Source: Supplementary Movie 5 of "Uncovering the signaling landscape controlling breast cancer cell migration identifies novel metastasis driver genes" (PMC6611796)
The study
The authors use imaging-based RNAi screening in two highly motile human triple-negative breast cancer cell lines, Hs578T and MDA-MB-231. They knock down signalling genes one at a time and test what each does to cell migration, then follow selected genes with live imaging.

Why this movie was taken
It is one of a set of live single-cell migration recordings, made for comparison with a mock-transfected control filmed the same way. Here Hs578T cells were transfected with a pool of four siRNAs against PRPF4B, a kinase that phosphorylates splicing components. About 65 h later they were reseeded on fibronectin-coated glass. The cells stably express GFP, shown in greyscale; it marks the cells so that they can be tracked and does not report any activity. Single view, 20x objective, stitched from 2x2 fields; 12 min between frames, 61 frames, about 12 h in total. No scale bar is given.

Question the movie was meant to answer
How do individual Hs578T cells move and behave over about 12 h when PRPF4B is knocked down?

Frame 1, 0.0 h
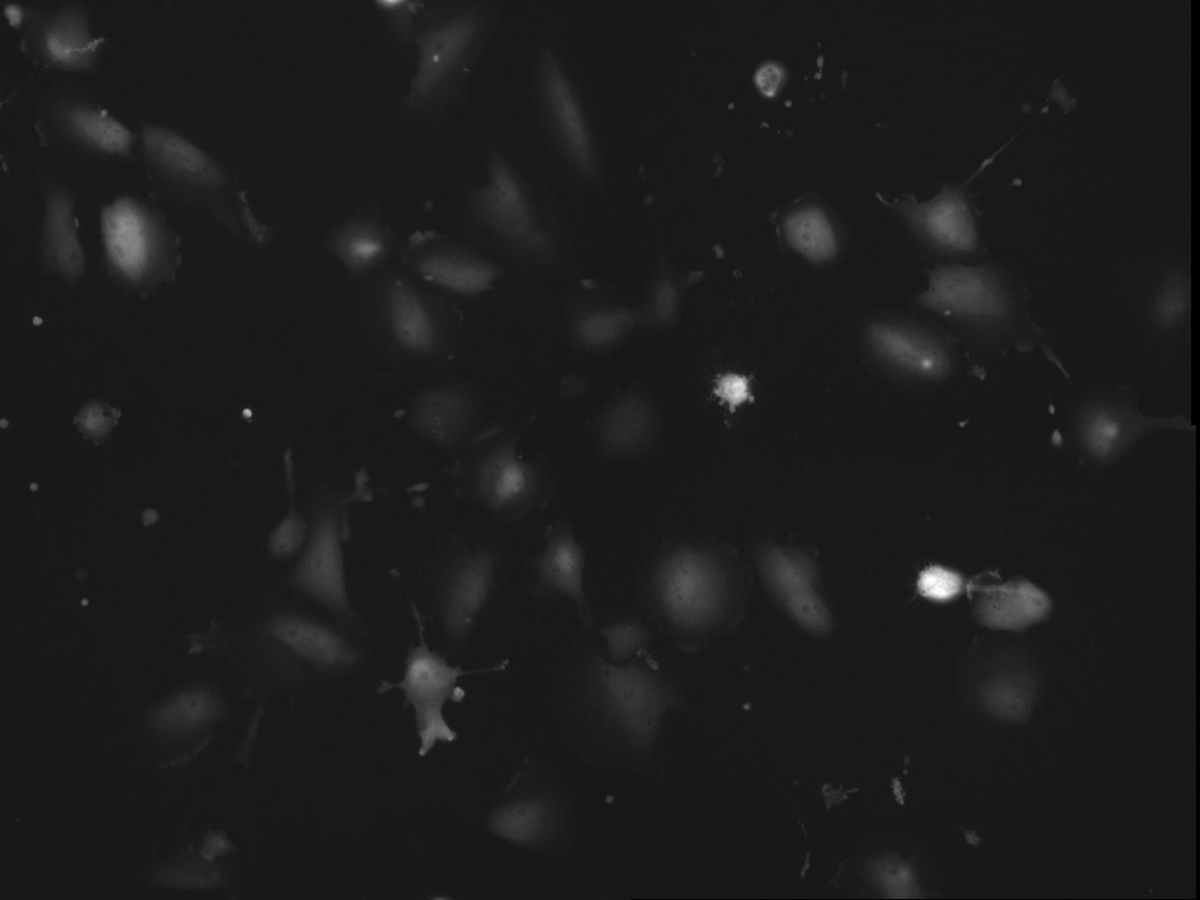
Hs578T cells are mesenchymal breast cancer cells that normally crawl singly. Actin polymerisation pushes out a flat lamellipodium, integrins grip the fibronectin, and myosin II contracts the cell body and peels the rear away. Moving forward requires one end to protrude while the other lets go. PRPF4B acts far upstream of this machinery: it phosphorylates spliceosome components, so knockdown about 65 h earlier would probably affect migration indirectly, through altered transcripts for adhesion, matrix or cytoskeletal proteins. The movie asks whether these cells can still polarise, detach and travel.

At the start most cells have attached and spread, and they lie sparsely enough to move independently. Their shapes are mixed: some are broad and rounded with no obvious front, others are spindle-shaped, and several trail long thin processes, which suggests tails still held by adhesions. One cell below centre extends several narrow arms at once, so it has no single dominant axis. Two compact, very bright cells, one with a ragged, spiky edge, have rounded up, concentrating their GFP; they could be dying, detaching or poorly spread, and the bright one beside a spread neighbour could also be mitotic. Scattered fragments suggest some earlier cell loss or torn-off tails. Speed and persistence cannot be judged from a single frame.

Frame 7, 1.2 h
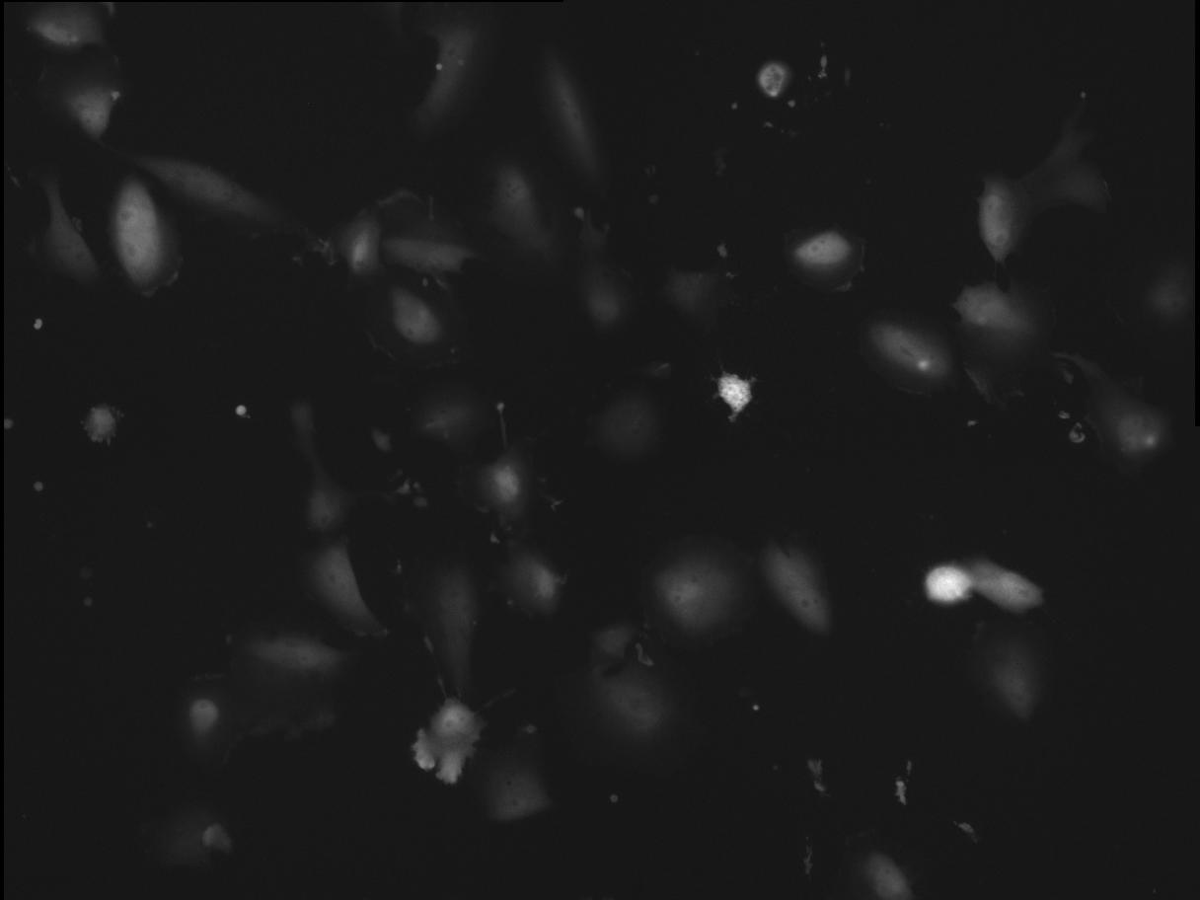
PRPF4B-depleted cells still build protrusions and reshape within an hour, but much of this activity yields little displacement. The upper-right cell with the long thin process narrows as that strand gives way at 0.6-0.8 h, then spreads a broad, faint lamella along that same side by 1.0-1.2 h, out to the fragments the strand left behind. That process therefore marked its next front, and my reading of such processes as adhesive tails does not hold for every cell. The right-edge cell moves its body a short way into its outward process by 0.6-0.8 h, then by 1.2 h has a long tapering process on the opposite side, so its axis is already unstable. The many-armed cell pulls in most of its arms and becomes a compact, lobed body, probably as contractility outpaces adhesion.

Several broad or spindle-shaped cells stay nearly in place, perhaps because adhesions hold them or no front dominates. The smooth, bright rounded cell has not divided, so mitosis remains possible but unproven; its spread neighbour ruffles and closes the gap to it by 1.2 h. The spiky one stays put. Without the control, none of this can be assigned to knockdown.

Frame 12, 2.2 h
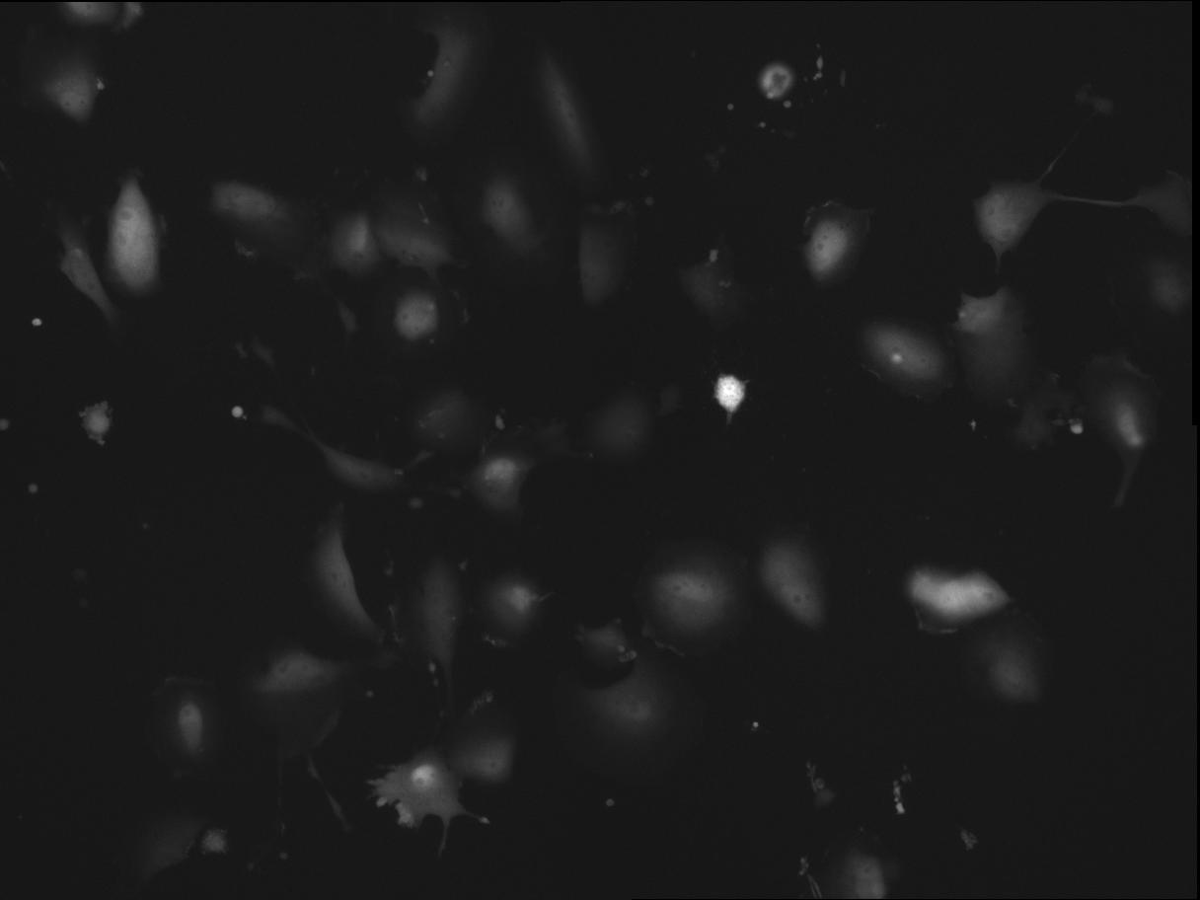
PRPF4B-depleted cells are polarising repeatedly, but whether the body follows the new front varies. The many-armed cell, compact at 1.2 h, spreads a ragged, lobed lamella within about 24 min and shifts its body downward. That lamella then reorients, suggesting competing protrusive zones rather than one persistent front. In the upper-right cell, the broad lamella narrows into a long tether reaching a flat end near the edge, while the body barely moves: probably the far adhesions hold but contraction cannot pull the body forward. The right-edge cell repolarises again, spreading upward and leaving a tapered tail below.

Travel is still possible: the small left-of-centre cell with a long process advances its body and stretches into a spindle, and the long upper-left spindle ruffles at its leading end and lets go of its thin rear by 2.2 h.

The smooth rounded cell blurs into its neighbour between 1.8 and 2.2 h. The pair's combined GFP was steady until 1.8 h and then falls by about a quarter in 24 min, while the neighbour keeps its dark nuclear spot. The round cell is therefore probably losing its contents, by lysis or engulfment, rather than dividing or respreading. The spiky cell stays put with fewer projections, while several broad cells hardly move.

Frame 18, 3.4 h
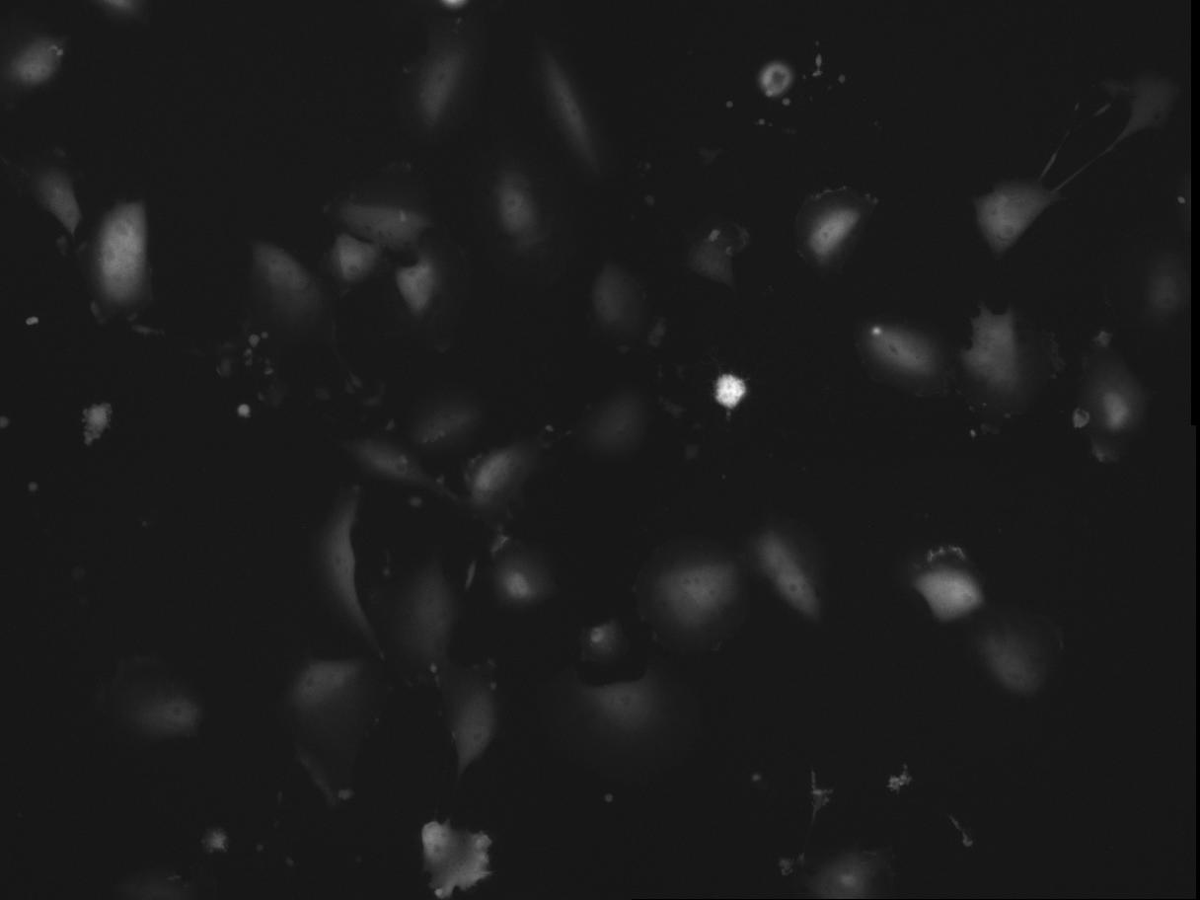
Several PRPF4B-depleted cells now complete a protrude-and-release cycle, so detachment is not generally blocked. The many-armed cell extends a lobed front downward by 2.4-2.6 h, draws its body after it and compacts near the lower edge, so its competing protrusions resolved into a consistent direction, more persistence than I inferred at 2.2 h. The small left-of-centre cell loses its long rear process by 2.4-2.6 h and advances, and the right-edge cell also retracts its tail quickly, probably as adhesions fail under contraction.

The upper-right cell still shows poor coupling: its distal flat end migrates upward along the edge, still joined by thin strands, while the body barely moves. The distal end therefore seems able to crawl almost independently.

The bright rounded cell is gone by about 3.2 h. The GFP left is less than half of what the pair held, close to the neighbour's own share at the start, so the survivor is most simply that neighbour. A dim ghost beside it fades meanwhile, which fits leakage after lysis or quenching after engulfment. The survivor, from here the ruffling cell, contracts and raises a ruffled arc on its upper side by 3.4 h. Other cells relocate modestly; the spiky cell remains rounded and stationary.

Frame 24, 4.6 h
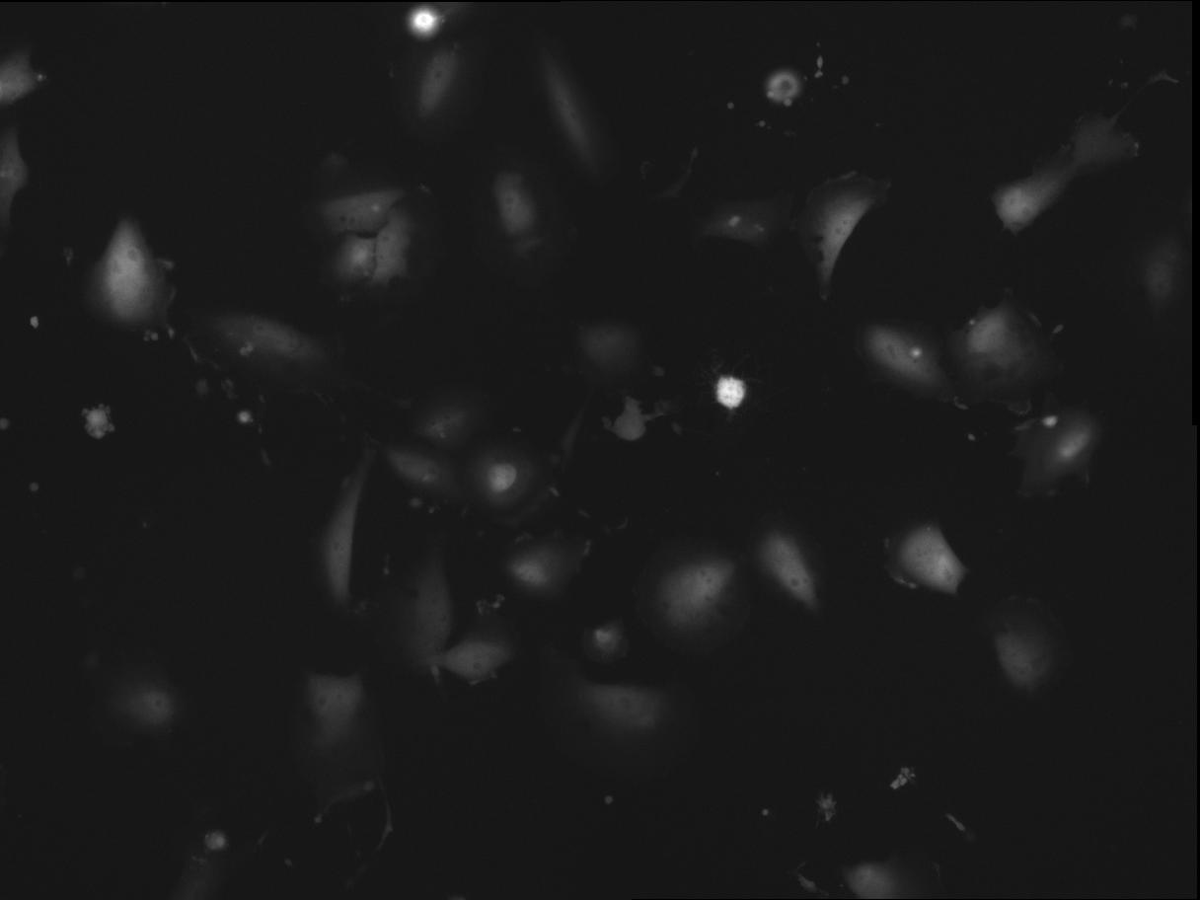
PRPF4B-depleted cells keep generating fronts, but some fronts fail or rotate before the body has gone far. In the upper-right cell, the far lamella gives way between 4.2 and 4.6 h and draws back toward the narrowing body, leaving a thin strand behind. Contraction probably overcame its adhesions, so it was not as independent as I suggested at 3.4 h. In the ruffling cell, the ruffled arc travels around the margin from top to left to lower left, probably as actin assembly relocates, while the body advances modestly.

The right-edge cell extends a narrow process downward, withdraws it by 4.4 h and spreads a fan leftward, and its body follows down and left. The many-armed cell leaves through the lower edge, and a cell above it moves upward as its lower tail retracts.

In the upper left, three neighbouring cells close up into a tight trio by 4.0-4.6 h. By contrast, the crescent-shaped upper cell holds a clear lamella opposite a smooth, concave rear yet barely advances, so polarity alone does not ensure travel. The spiky cell remains stationary.

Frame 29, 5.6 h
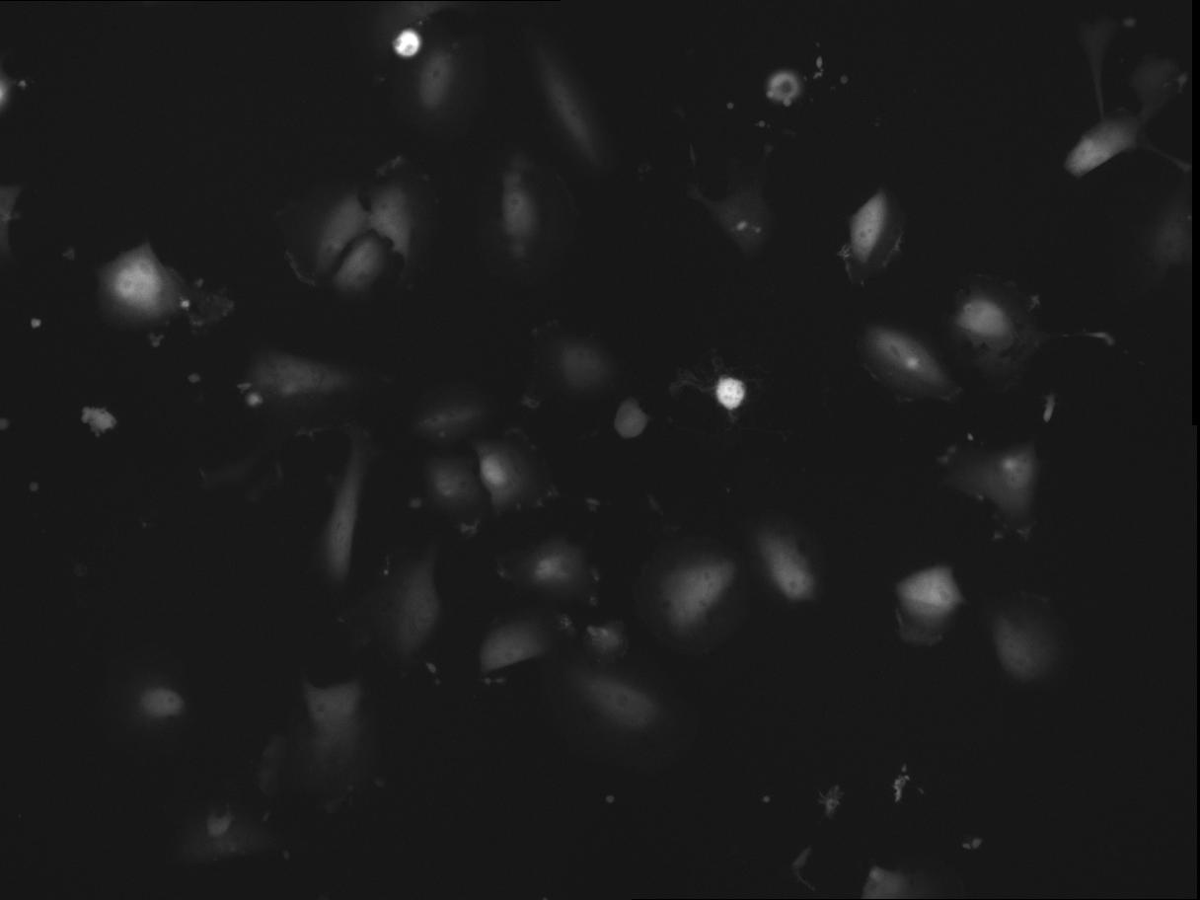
The PRPF4B-depleted cells keep rebuilding their polarity, and some now turn protrusion into real travel. The crescent-shaped upper cell reverses: its lower tail shortens and a ruffle breaks out of the formerly smooth, concave rear by 5.0-5.2 h, then the cell becomes a compact spindle with a lamella on that side. Releasing the tail probably removed tension or contractility that had kept the rear from protruding.

The upper-right cell advances about a body length to where its lamella had lain and sends out three thin branches. My 4.6 h reading of a failed front was therefore too pessimistic; coupling was delayed. The ruffling cell advances downward behind a consolidated lamella, whereas the right-edge cell repeatedly extends and withdraws leftward and downward processes as its body creeps between them.

In the upper-left trio, lamellae spread outward while dark clefts widen between neighbours, consistent with contact inhibition of locomotion. The spiky cell and several broad cells still barely move.

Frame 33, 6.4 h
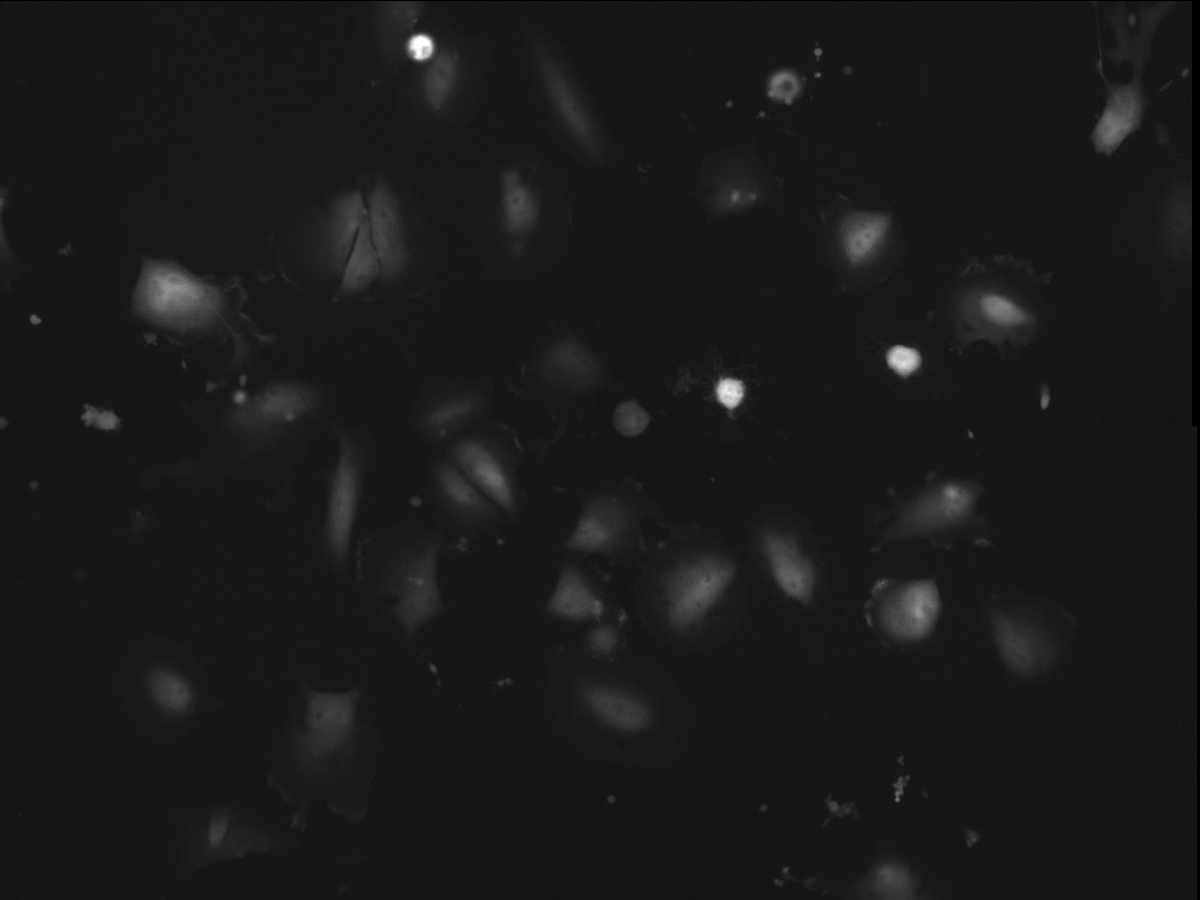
The PRPF4B-depleted cells show both local crawling and abrupt loss of spreading. A spindle-shaped cell right of centre keeps its shape through 6.0 h, then pulls in both ends by 6.2 h and is small, bright and round by 6.4 h. Rapid adhesion loss with cortical contraction probably concentrates its GFP. Mitotic entry is plausible, but apoptosis, detachment or reversible rounding would look similar, and no daughters or blebs are visible.

The right-edge cell sends a long process leftward by 6.2 h and shortens it by 6.4 h as its body moves that way, so this protrusion contributes to travel. Two lower-central cells advance up and to the right, one behind a ragged lamella, while the bright left-hand cell follows a ruffled front inward.

In the upper-left trio, the clefts narrow to thin lines and the cells stay together, which weakens my contact-inhibition reading at 5.6 h. The upper-right cell loses its side branch and pivots toward its upper ones. The spiky cell remains stationary.

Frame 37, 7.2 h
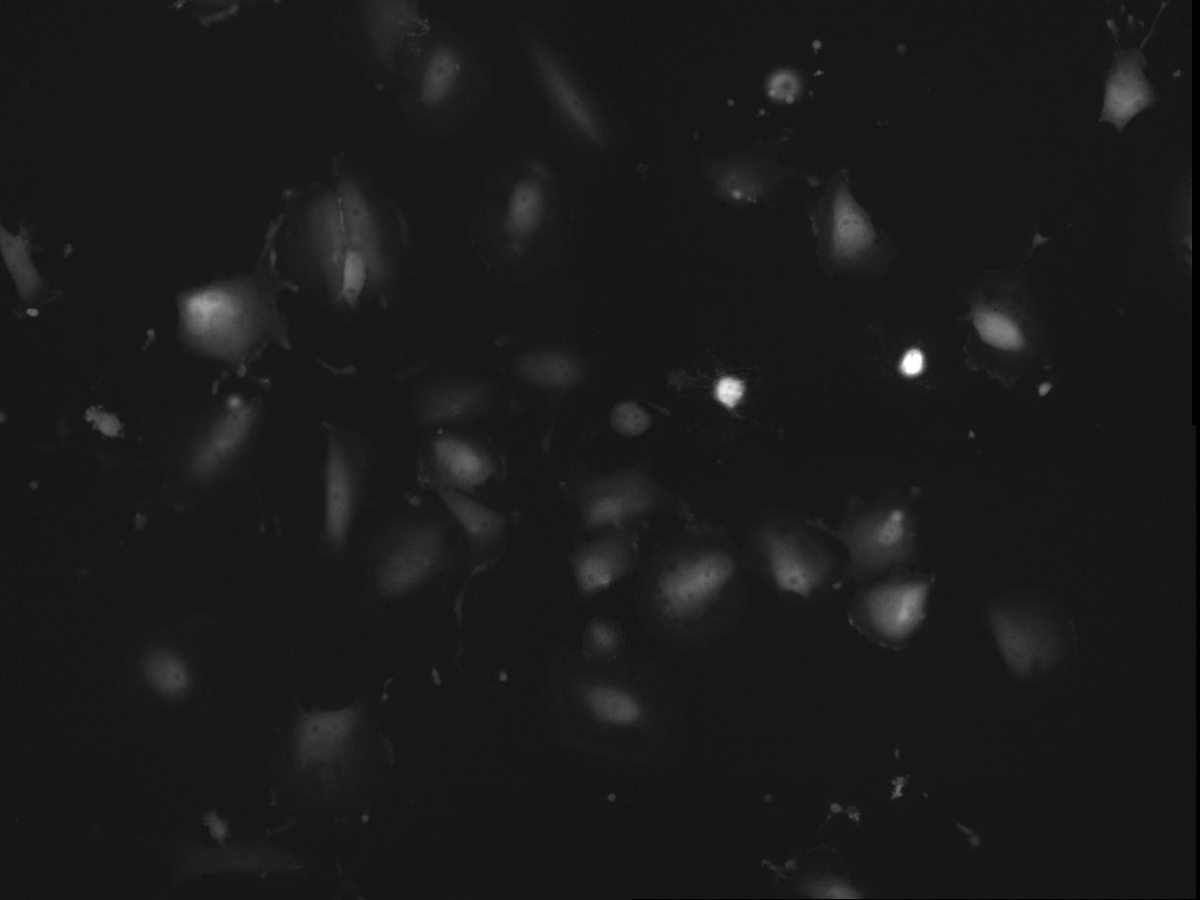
The PRPF4B-depleted cells keep turning new fronts into short advances, with neighbours influencing where they go. The bright left-hand cell compacts as a ruffled arc sweeps to its inner side at 6.8-7.0 h, then spreads a lamella there by 7.2 h, its body following toward the trio. Within that trio, the wedge-shaped middle cell draws into a body at the lower end with a thin strand trailing up between its neighbours, as if crawling or being squeezed out while they close in.

In the central pair, the lower cell sends a thin process downward as its neighbour compacts, and the cells begin to separate. The upper-right cell shifts up toward its slender branches. By contrast, the ruffling cell's ruffles keep circling its margin with little travel.

The newly rounded cell has shrunk further without dividing or respreading after about 50 min, though it keeps its GFP, so its membrane is probably intact. Death or detachment looks likelier than mitosis, which remains possible. A round bright cell at the top edge disappears between 7.0 and 7.2 h. Nearly half the GFP there goes with it, and the two flat cells beside it do not change, so it probably floated off rather than respread.

